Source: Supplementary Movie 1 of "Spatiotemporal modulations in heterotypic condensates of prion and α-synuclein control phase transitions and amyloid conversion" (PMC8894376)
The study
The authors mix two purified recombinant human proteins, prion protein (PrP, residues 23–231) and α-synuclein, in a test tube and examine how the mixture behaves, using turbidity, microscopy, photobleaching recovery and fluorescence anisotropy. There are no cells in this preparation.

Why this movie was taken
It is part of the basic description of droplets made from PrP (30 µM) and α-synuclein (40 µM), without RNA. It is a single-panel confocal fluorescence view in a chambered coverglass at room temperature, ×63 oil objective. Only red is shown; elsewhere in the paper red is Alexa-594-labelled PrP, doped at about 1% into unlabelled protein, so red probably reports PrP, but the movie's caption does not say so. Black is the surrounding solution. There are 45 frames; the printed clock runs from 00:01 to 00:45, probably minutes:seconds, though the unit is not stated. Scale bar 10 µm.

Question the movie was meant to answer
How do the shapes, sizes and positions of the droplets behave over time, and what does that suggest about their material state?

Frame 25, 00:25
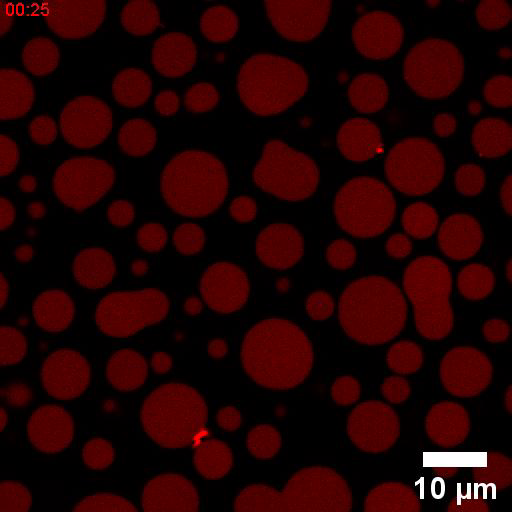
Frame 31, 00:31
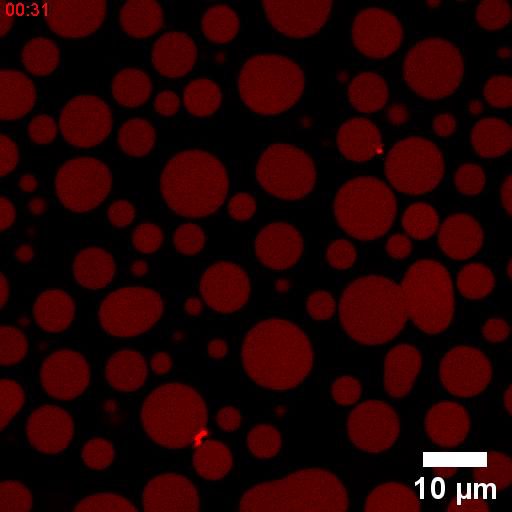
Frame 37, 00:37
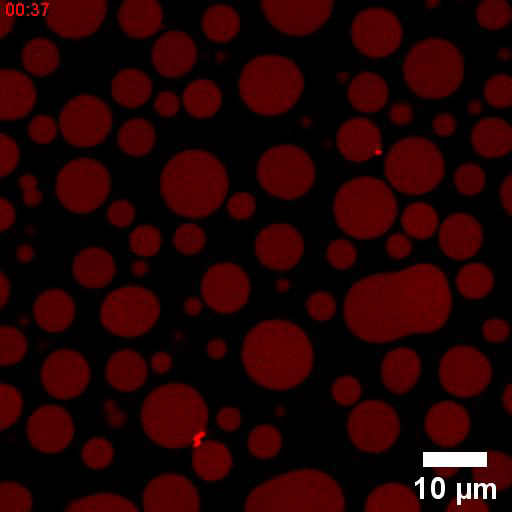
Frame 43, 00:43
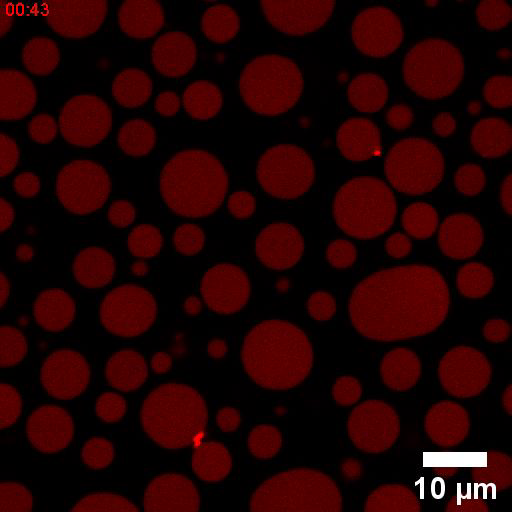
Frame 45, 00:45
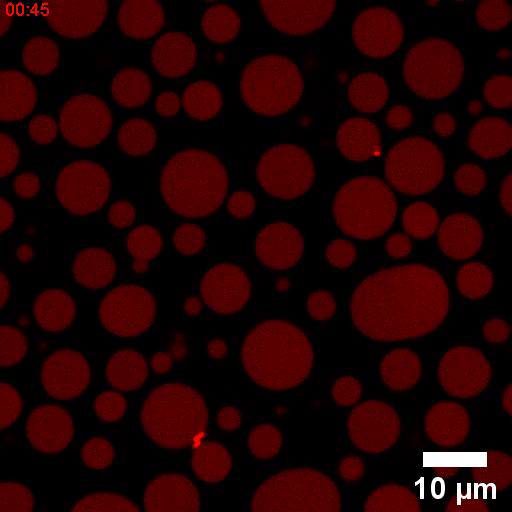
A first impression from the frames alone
The fused body rounds while its two halves keep different label levels. After the bridge opens, the outline goes from two lobes to a smooth oval, yet the half from the brighter partner stays brighter to the last frame (about 13% in the earlier notes). The smaller, earlier oval evens out over roughly 20 clock units. Shape relaxation is driven by surface tension against bulk viscosity, whereas label equalisation needs molecules to diffuse along the body. As a rough calculation for simple one-dimensional diffusion, a contrast that barely falls over 14 units in a 16 µm body, but fades in about 20 units in a body near 9 µm, suggests a diffusivity of a few tenths of a µm² per clock unit. If so, this fusion movie contains an unplanned mixing assay for labelled protein, probably PrP. Unequal droplet height or focus could mimic the contrast.

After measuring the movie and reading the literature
Merged protein droplets round before they mix
In all five merging droplet pairs measured in this one movie, the outline became round faster than the brightness difference between the two halves faded, which fits flow being quicker than the spreading of labelled protein, although unequal droplet height has not been ruled out.

Not tested first: no z-stack, second colour or confirmed frame interval exists, so brightness is seen while concentration and diffusion are inferred.

The main body is as described. Its parents sit near 83 and 92 grey levels before they touch. When they join, a sharp step lies at the contact line. The outline contracts from an aspect ratio of 1.80 to 1.36 and the right end is still about 15% brighter at the last frame. Unfused droplets also have gradients, mostly brighter to the right, so part of that contrast is baseline.

It is not a single oddity. In 5 of 5 fusion events fitted, shape relaxed faster than contrast, by 2.1 to 15 times, and this survives removing the optical gradient. A sixth event was too short. Contrast visibly fades in three of the five; in the main body and the top pair it hardly falls, although the boundary blurs in both.

Is the contrast labelled protein? I put it at 0.7. In the main body, top pair and left oval, parent size predicts only -0.5, -0.4 and 2.1 of the 9.0, 9.4 and 7.0 grey levels seen, and edge sharpness is similar for the parents of the first two. But there is evidence the other way. In all three fading events the dim parent is the smaller one, as optical loss would give, and in the left-middle pair size explains most of the difference. The fused level matches the volume-weighted mean clearly in only one of three mixed bodies, so that test gives no support. Fused cross-sections are larger than two spheres would make, which leaves room for flattening. A fixed plane fits better than diffusion in two of six events. The best argument against height is that contrast lags shape.

Simulated diffusion gives about 0.1 µm² per clock unit, range 0.06-0.4, so 'a few tenths' is the high end. FRAP read by eye from Fig. 1j suggests about 0.02 µm²/s: not a match if the clock is seconds.

The paper uses the movie only for fusion and calls the dense phase homogeneous. Figs 1-3 and S2 show no mixing analysis. Fast fusion with slow diffusion is known for α-synuclein/tau and unequal droplets for Ddx4. What is left is a same-droplet comparison in this mixture. Decisive test: two PrP dyes, z-stacks, known timing.

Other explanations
Unequal height, flattening or defocus (about 0.15 as main cause): fits the smaller-is-dimmer parents of L, S, C and the excess cross-section. Against: in A and T the smaller parent is brighter, edge widths are similar (2.5 and 3.0 px), and contrast lags shape in 5 of 5. Untested without z-stacks.
Static optical gradient (about 0.1 as main cause): real and contributes a few grey levels; some control gradients also drift with time (c2 in y -4.4 to -0.4, c5), so they are not purely static and may include leftover mixing. Does not give the step at first contact, and removing it keeps 5 of 5.
Immiscible phases or one gelled half (about 0.03): the boundary blurs and both halves round; but A and T were not followed to uniformity.
Dye brightness or label fraction rather than protein amount: not separable in one channel; it would still make the halves a tracer.

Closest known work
Nearest: PMC9357037 (opened), α-synuclein/tau and polylysine coacervates: FRAP D of α-synuclein 0.013, 0.026 and 0.18 µm²/s, with fusion within milliseconds to 200 ms. Same: electrostatic α-synuclein coacervates, fast fusion with slow diffusion. Different: measured separately, no mixing after fusion in the passages read.
PMC12641978 (opened): Ddx4 droplets in one sample differ up to two-fold in dense-phase concentration. Same kind of unequal droplets; not followed through fusion.
PMC8514506 (opened): fusion speed set by viscosity, tension and shear relaxation; no label mixing in passages read.
PMC8580480 (opened): diffusion inside droplets from spatial FRAP, not fusion.
PMC7492283 (opened): viscosity, FRAP and fusion times of polyK/polyR, nested phases.
PMC6265330 (opened): slow NPM1 fusion with aging.
Left as new: the same-droplet comparison of rounding and label fading in PrP/α-synuclein, 5 events of one movie. Ten searches of titles and abstracts are not exhaustive.

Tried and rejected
First diffusion fit failed for five of six events because parents were already joined at the threshold; rerun with separate seeds. Automatic merge list has touch-only false merges. Erf widths jump between frames; the first value in A with little gradient removed (57, 51 px) is a failed fit. Control tests in a check failed to isolate the dim parent for S and C at the stricter threshold, so a check values are used there. The conservation argument used in my first draft was withdrawn as uninformative. Main-body D changes three- to four-fold with the baseline. Event R is unusable for D.

